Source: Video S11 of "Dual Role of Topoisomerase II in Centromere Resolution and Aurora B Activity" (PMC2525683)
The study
The authors use RNA interference and live 3D imaging in Drosophila S2 cells to ask what topoisomerase II (TOPO II, an enzyme that untangles DNA) does in mitosis, and whether any effects depend on cohesin, the complex that holds sister chromatids together.

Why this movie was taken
It shows an S2 cell 96 h after adding double-stranded RNA against both TOPO II and the cohesin subunit RAD21. The cells stably express CID-GFP (centromeres) and RFP-H2B (histone, chromatin). Z-stacks of ten sections covering 10 µm were taken every 15 s. The blue, cyan and yellow dots are drawn on by the authors: two dots of the same colour mark the two CID-GFP dots of one pair. The caption describes a red/green merge on the left and CID-GFP in white on the right, but the frames seen show one grey image with coloured dots; which channel is grey is not stated. No clock or scale bar is visible. Videos S10 and S11 have the same caption.

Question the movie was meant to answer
How do chromosomes and the two members of each marked centromere pair behave during mitosis when both proteins are depleted?

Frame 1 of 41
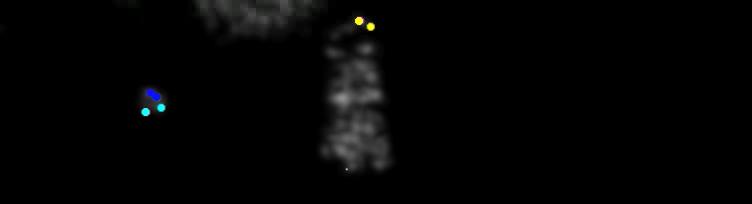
This Drosophila S2 cell is in mitosis, with most of its centromeres gathered in a metaphase-like plate and two marked pairs stranded well off to one side. Normally, cohesin (including RAD21) holds sister chromatids together while their kinetochores, built on CID-containing centromeres, attach to microtubules from opposite poles. Sister DNAs also leave replication intertwined, and TOPO II must resolve these links for clean separation. At anaphase, separase cuts RAD21 and the sisters part.

In other work, cutting RAD21 lets sisters part early, so chromosomes scatter and never settle on a plate (PMC2258333). Removing TOPO II as well asks whether DNA entanglement alone can keep sisters together, and whether chromosome errors after TOPO II loss require cohesin.

The signal here is CID-GFP: Video S10 shows this same cell with the histone channel, and its centromere image matches. There, chromatin extends well beyond the centromere band, and the blue and cyan pairs lie on one small body of chromatin. The yellow pair sits at one end of the plate; blue and cyan lie far from it, probably toward a spindle pole, though the spindle is unlabelled. Both members of each pair remain close, the blue ones almost touching. One frame cannot show whether DNA links, residual cohesin or shared attachment to one pole keeps them together. The diffuse signal at the upper edge is a neighbouring cell's nucleus.

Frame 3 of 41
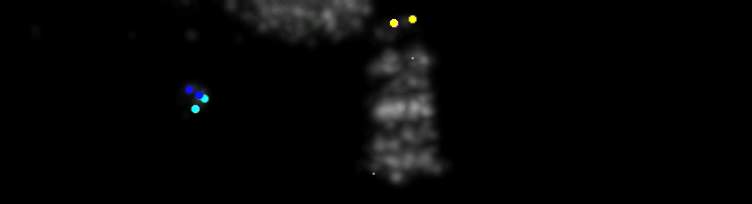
The cell stays in a metaphase-like state over these 30 s: the plate holds together, and the stranded blue and cyan pairs get no closer to it. The plate, the stranded pairs and the neighbouring nucleus all shift together, so this is drift of the cells or the field rather than chromosome transport.

The centromeres do move within their pairs. The yellow members draw modestly apart, along an axis roughly perpendicular to the plate, as expected if sister kinetochores are pulled toward opposite poles while something still links them. The blue members also part slightly, while the cyan pair swings round and ends up beside the blue one without separating further. That reorientation without travel toward the plate fits chromosomes held near one pole, perhaps by attachments to that pole alone, although microtubules are unlabelled. Projecting a three-dimensional pair can also change its apparent spacing, so the stretch remains tentative. No anaphase separation is visible.

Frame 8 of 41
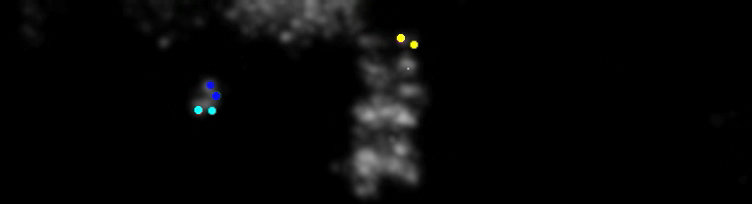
The plate resolves into two rows of centromeres, while the stranded chromosomes make their first steady approach to it. Across this roughly 75 s, bright CID-GFP clusters settle along both faces of the plate with a dimmer middle. Sister centromeres drawn toward opposite poles look like this in control metaphase cells, so most sisters in this cell are probably bioriented and still linked. The plate does not widen and signal still bridges its faces, so this is paired tension rather than anaphase.

The yellow centromeres come together, then part again without exceeding their earlier spacing. By the end both members lie beside the far row instead of spanning the two rows, which hints that both may face the far pole, although a pair tilted in depth could look similar.

The blue and cyan pairs reorient yet stay paired while approaching. Blue closes about a fifth of its gap to the nearest face of the plate and cyan about a seventh. This could be slow congression or the spindle shortening. Their persistent pairing fits residual DNA links, though leftover cohesin or attachment of both members to one pole remains possible.

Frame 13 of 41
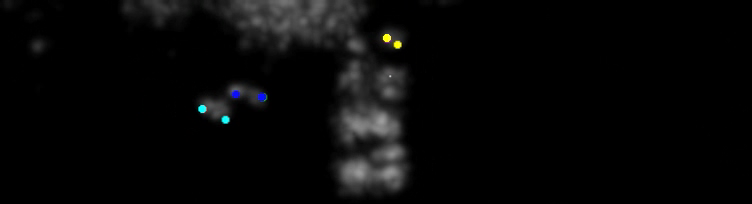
The blue chromosome is now congressing: its centromere pair has turned from lying across the path to the plate to pointing along it, and has closed over a third of its gap to the plate. Most of that travel comes in the last 30 s, after the pair has turned. Its marked spacing roughly doubles in the final frame, but that image mixes two successive time points of a moving chromosome, so the widening cannot be read as stretch. The approach could come from a kinetochore gaining microtubules from the far pole, or from plus-end motors carrying it along existing fibres.

The cyan pair lags, approaching only modestly. Its marked spacing opens, shrinks and opens again; the last opening has the same problem, and the earlier changes could reflect fluctuating pull or tilting in depth. Blue's independent progress argues against spindle shortening as the main cause of the approach.

The plate remains two-sided but bridged and no wider, so anaphase has not begun. The yellow pair stays close and lies with the far row rather than across the plate. The blue and cyan pairs each travel as a unit, which fits a surviving link by DNA entanglement or leftover cohesin, but also two members held by fibres from the same pole.

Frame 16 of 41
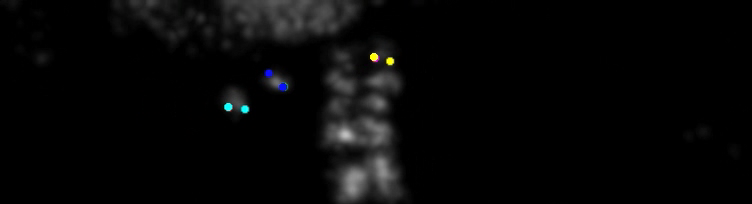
Both stranded chromosomes are now congressing. The blue pair closes about a third of its remaining distance to the plate, and the cyan pair, now pointing along its path, covers nearly as much ground. Both move against the drift of the plate and neighbouring nucleus, so the cell itself is transporting them. In the histone view of this cell (Video S10), their shared chromatin has by now reached the plate's chromatin while the cyan centromeres stay on its near-pole side. That fits kinetochores still facing the near pole as the chromatin arms are carried toward the equator, although microtubules are unlabelled.

The marked spacings narrow and partly reopen, but each pair's CID-GFP mostly forms one unresolved spot, so elastic recoil is only a possibility. Because the pairs now advance almost together, spindle shortening is harder to exclude than I suggested earlier.

The plate's two rows of centromeres are more distinct, but their spacing has barely grown, so this is still tension on linked sisters rather than anaphase. The yellow pair turns closer to the pole-to-pole axis and parts slightly, yet both its members straddle the far row and their spacing is about half that between rows. This suggests that both face the far pole rather than being bioriented. Sister linkage clearly could persist here, by DNA entanglement or leftover cohesin, but shared attachment would also keep these pairs together.

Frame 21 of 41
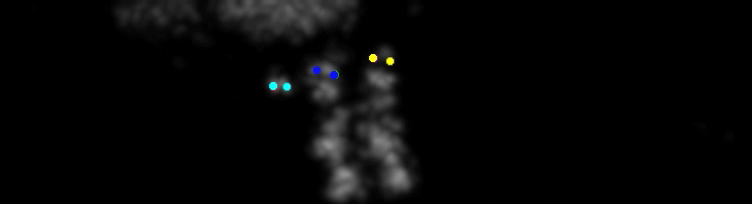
The cell has probably entered anaphase at its centromeres. Over the last minute or so the two centromere rows have parted to about one and a half times their earlier spacing, with a dark lane opening through much of the plate. Chromatin has not parted with them: the histone view of this cell (Video S10) shows the arms still filling that lane.

The marked pairs are not splitting with the plate. The yellow centromeres keep their spacing and both lie with the far group, while the blue pair has reached the near group. Both yellow members may be attached to the far pole. If these are sisters, they risk missegregating together.

Blue's marked spacing shortens by about half, then widens again as the pair arrives; cyan's widens, then shortens, while the pair more than halves its gap to the near group. Cyan's continued travel toward the equator as the near group shifts the opposite way argues against simple poleward pulling, and perhaps reflects attachment to the far pole or motor transport. Unresolved DNA entanglement could explain the persistent pairing, but so could leftover cohesin or shared attachments.

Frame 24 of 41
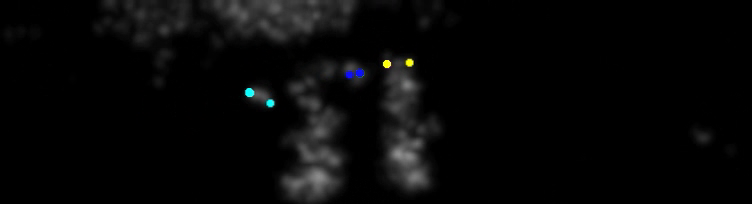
The cell is now clearly in anaphase, and the marked pairs are travelling intact rather than splitting. The two main centromere groups move apart to about 1.7 times their spacing 45 s ago, and the centromere signal still spanning part of the lane disappears after the first step. Their chromosome arms have not yet parted: in the histone view (Video S10), chromatin still fills the space between the groups. Arms normally trail the centromeres early in anaphase, so this could be ordinary lag, with unresolved entanglement perhaps adding to it.

Both yellow centromeres go with the far group, strengthening the case for missegregation if they are sisters. The cyan pair makes a last small advance, then reverses and moves poleward with the near group, probably because near-pole fibres now dominate. The blue pair was only passing through the near group, not joining it as I suggested. It crosses into the midzone and lags there, its spacing roughly halved at the end. Opposing pulls on it may have slackened, or the pair may have tilted in depth.

Persistent DNA entanglement could keep these pairs unsplit, as could attachment of both members to one pole or, less likely if separase is active, leftover cohesin.

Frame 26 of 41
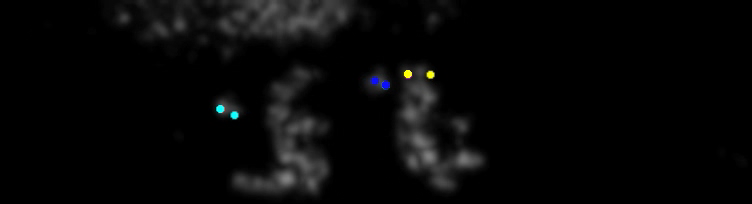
Anaphase poleward movement continues, and all three marked pairs are now being carried whole toward one pole or the other. The two main centromere groups separate by roughly another 55% in 30 s. Their lower ends sweep poleward, curving both groups, as expected if fibres of different lengths converge on each pole and the outer chromosomes move unevenly. Behind the leading centromeres, chromatin still fills the midzone in the histone view of this cell (Video S10).

The blue pair was not stalled in the midzone: it crosses to the far side of the equator and moves behind the far group at a similar pace, with no lasting change in spacing. Having started on the near side, it is probably now dominated by far-pole microtubules. The cyan pair moves poleward with the near group, its spacing about a third shorter, probably because opposing pull has relaxed or the pair has tilted. The yellow pair keeps its spacing within the far group.

If these are sisters, all three are heading for missegregation. Shared attachment to one pole could drive this; persistent entanglement may also bind the sisters, but their joint travel alone cannot prove it.

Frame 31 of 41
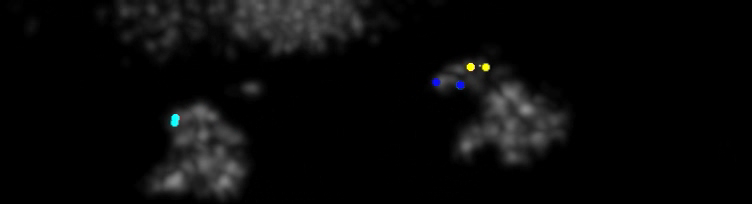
The cell is in mid to late anaphase: the two main centromere groups have more than doubled their separation in 75 s and are drawing together near each pole. Chromatin arms finish parting only now. In the histone view (Video S10), the midzone thins steadily over about 45 s and is nearly clear by the end, although a few arms still trail toward it. Arm separation therefore follows centromere separation by roughly two minutes.

The cyan pair barely moves while the near group catches up, then travels outward with it for the last 30 s, probably because the pole itself is now moving as the spindle elongates. Its spacing collapses at the end, through lost tension or tilting in depth. The blue and yellow pairs stay whole but now lag, so yellow has slipped to the far group's trailing side and blue never caught up. Blue's spacing fluctuates and roughly doubles along the direction of travel, perhaps because its trailing member is held back by a remaining link or by other-pole fibres.

An unmarked centromere from the near group's end also lags on a tail of chromatin, perhaps entangled or attached to both poles. All three marked pairs remain unsplit well after the main groups parted, which strengthens the case for missegregation, though not entanglement specifically.

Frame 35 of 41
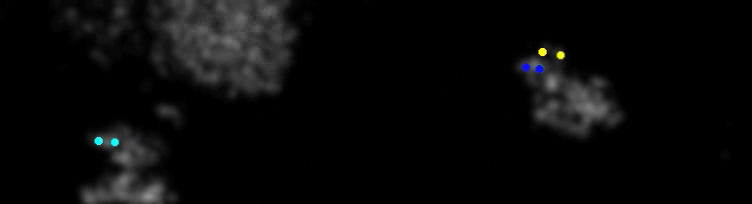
The cell is still in late anaphase, and the main centromere groups separate by roughly another half in 60 s. Both are compact and chromatin has parted, so spindle elongation (anaphase B) probably drives most of this. The neighbouring nucleus moves with the near group, but the wider view in Video S10 shows a neighbour beside the far group being displaced the other way. That fits an elongating cell pushing its neighbours aside, not drift of the field.

The blue and yellow pairs no longer fall behind. Blue closes about a quarter of its gap to the far group and yellow a little, although both remain outside the main cluster of centromeres. Blue's spacing halves in the first 15 s, then partly reopens, as a stretched link would if its trailing pull eased, or a pair tilting in depth. Yellow shortens and reopens, while cyan's collapsed spacing recovers, so that collapse was transient.

The near group's centromeres gather in two clumps, with cyan on the poleward side of one. The unmarked lagging centromere, at times two-lobed as a sister pair would be, follows at the trailing edge of the near group's chromatin. No marked pair has split, so missegregation looks increasingly likely if they are sisters.

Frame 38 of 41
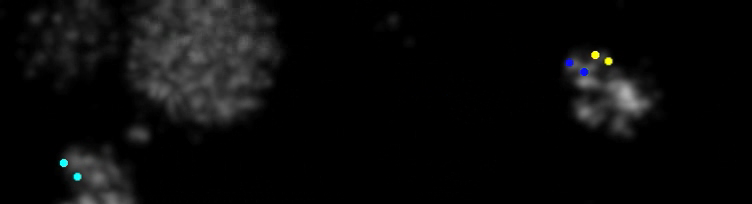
The cell is probably nearing the end of anaphase B: the main groups still separate, by roughly 15% in 45 s, slower than before. The near group and the neighbouring nucleus move together while cells on the other side are pushed the opposite way, so cell elongation rather than drift still carries most of this motion.

Blue and yellow gain slightly on the far group and now sit at its edge, both centromeres of each pair together. Blue's spacing falls by about 40% over 30 s, then more than doubles, so the earlier shortening was not lasting relaxation. That fits a compliant link under fluctuating pull, or a tilting pair. Cyan stays whole on the near group's outer flank. The unmarked lagging centromere remains apart from the other near-group centromeres, but it lies on the trailing edge of their chromatin, so its chromosome has probably not been left behind.

The far group's centromeres resolve into lobes and short rods, probably clusters of centromeres at the pole-facing side of a chromatin mass that is by now rounded and compact in the histone view (Video S10). If sisters, all three pairs have effectively missegregated, but shared attachment still rivals entanglement as the cause.

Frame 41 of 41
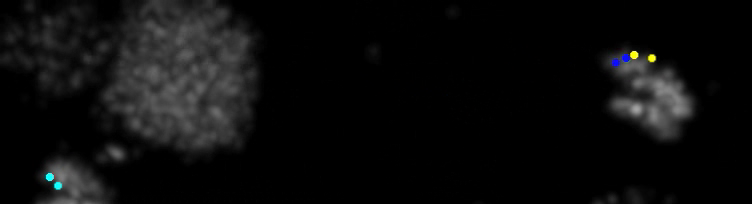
The cell ends the movie still elongating: the main groups separate by another 12% or so in 45 s, and all three marked pairs remain whole. The near group again moves with the neighbouring nucleus, as if the growing daughter is pushing it along.

The far group's CID-GFP shows clustered centromeres, and the histone view of this cell (Video S10) places them on the pole-facing side of a rounded chromatin mass with no visible bridge behind it. Kinetochores therefore still lead and chromatin follows, although neither marker can show whether nuclear envelopes are forming. Blue and yellow keep pace at the edge of the far cluster and now lie almost end to end. Blue and cyan spacing each fall by roughly a third, perhaps as opposing pull fades, while yellow's only fluctuates. The unmarked lagging centromere still trails the near cluster.

If the pairs are sisters, blue and yellow have gone to one pole and cyan to the other, so all three have missegregated. In the TOPO II-only cell of Video S4, marked pairs also travel unsplit, whereas control pairs in Video S1 split at anaphase. This error therefore does not need normal RAD21 levels. Most chromatin still separated despite the TOPO II treatment, but how much enzyme remained is not shown, and whether entanglement, leftover cohesin or shared attachment kept these pairs together remains unresolved.

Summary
Mitosis sorts sister chromatids by attaching their kinetochores to opposite poles while a link resists the pull. Cohesin normally supplies most of that link, and TOPO II removes the DNA entanglement left by replication. This S2 cell, depleted of both, began with a metaphase-like plate and two stranded centromere pairs, blue and cyan. The signal is CID-GFP; Video S10 shows the same cell with its chromatin. Times come from frame number and may run about 10% short, because this file skips a few of S10's frames and blends others.

Over 0–105 s the plate resolved into two centromere rows and the stranded pairs began to approach. By 180 s blue was congressing, and by 225 s cyan was too. Centromere rows began parting at about 255–300 s and were clearly in anaphase by 345 s, while chromatin arms still filled the midzone; the arms parted over about 390–450 s. Blue crossed the equator intact by 375 s and followed the far group. Cyan reversed and went with the near group, while yellow stayed with the far group. From 450 to 600 s the groups kept separating, probably mainly by spindle elongation (anaphase B), with an unmarked centromere lagging. The chromatin masses were rounded at the end; whether nuclei had re-formed cannot be told.

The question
Most centromeres and then most chromatin divide into two groups, but each marked pair travels as a unit. Blue congresses and crosses to the far side (frames 13–31), yellow lies beside the far row before anaphase and goes with it, and cyan approaches, then retreats with the near group (frames 24–41). No marked pair splits, so if the dots mark sisters, all three nondisjoin.

The movie answers the descriptive question clearly for these pairs and only partly for mechanism. Control pairs split at anaphase (Video S1), and pairs in a TOPO II-only cell travel unsplit (Video S4), so the error resembles TOPO II loss and does not need normal RAD21 levels. A RAD21-only cell (Video S12) never forms an orderly plate, so the two rows here suggest that a link, probably DNA entanglement, survives codepletion. Joint travel itself may reflect that link, residual cohesin or both sisters attaching to one pole (syntely). These are single cells, and this one has no microtubule label.

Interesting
1. Anaphase began while cyan's centromeres were still off the plate. Its kinetochores may have satisfied the spindle checkpoint through attachments to one pole, or the checkpoint may be weak. Timing is fairly certain, cause is not. Image Mad2 or BubR1 with tubulin, and test whether colchicine still arrests these cells.

2. Blue started near one pole and ended toward the other, still paired, so its dominant attachment probably changed around anaphase onset. The crossing is clear; the attachment change is moderately likely. Aurora B converts same-pole attachments to bioriented ones in S2 cells (PMC3719216), and CENP-meta helps chromosomes congress (PMC4058087). Label microtubules and Aurora B, then inhibit either and see whether crossing fails.

3. Centromeres and arms parted about two minutes apart, and marked pair spacing fluctuated throughout. Entangled DNA could both delay arms and give pairs a compliant link. The delay is clear but may be ordinary trailing of arms; the stretching is low confidence, because pairs are often unresolved, may tilt in depth, and one apparent stretch (frame 13) is a blend of two time points. Measure spacing in three dimensions, time arm separation against controls, and compare cells with TOPO II restored or RAD21 cleaved by TEV protease.

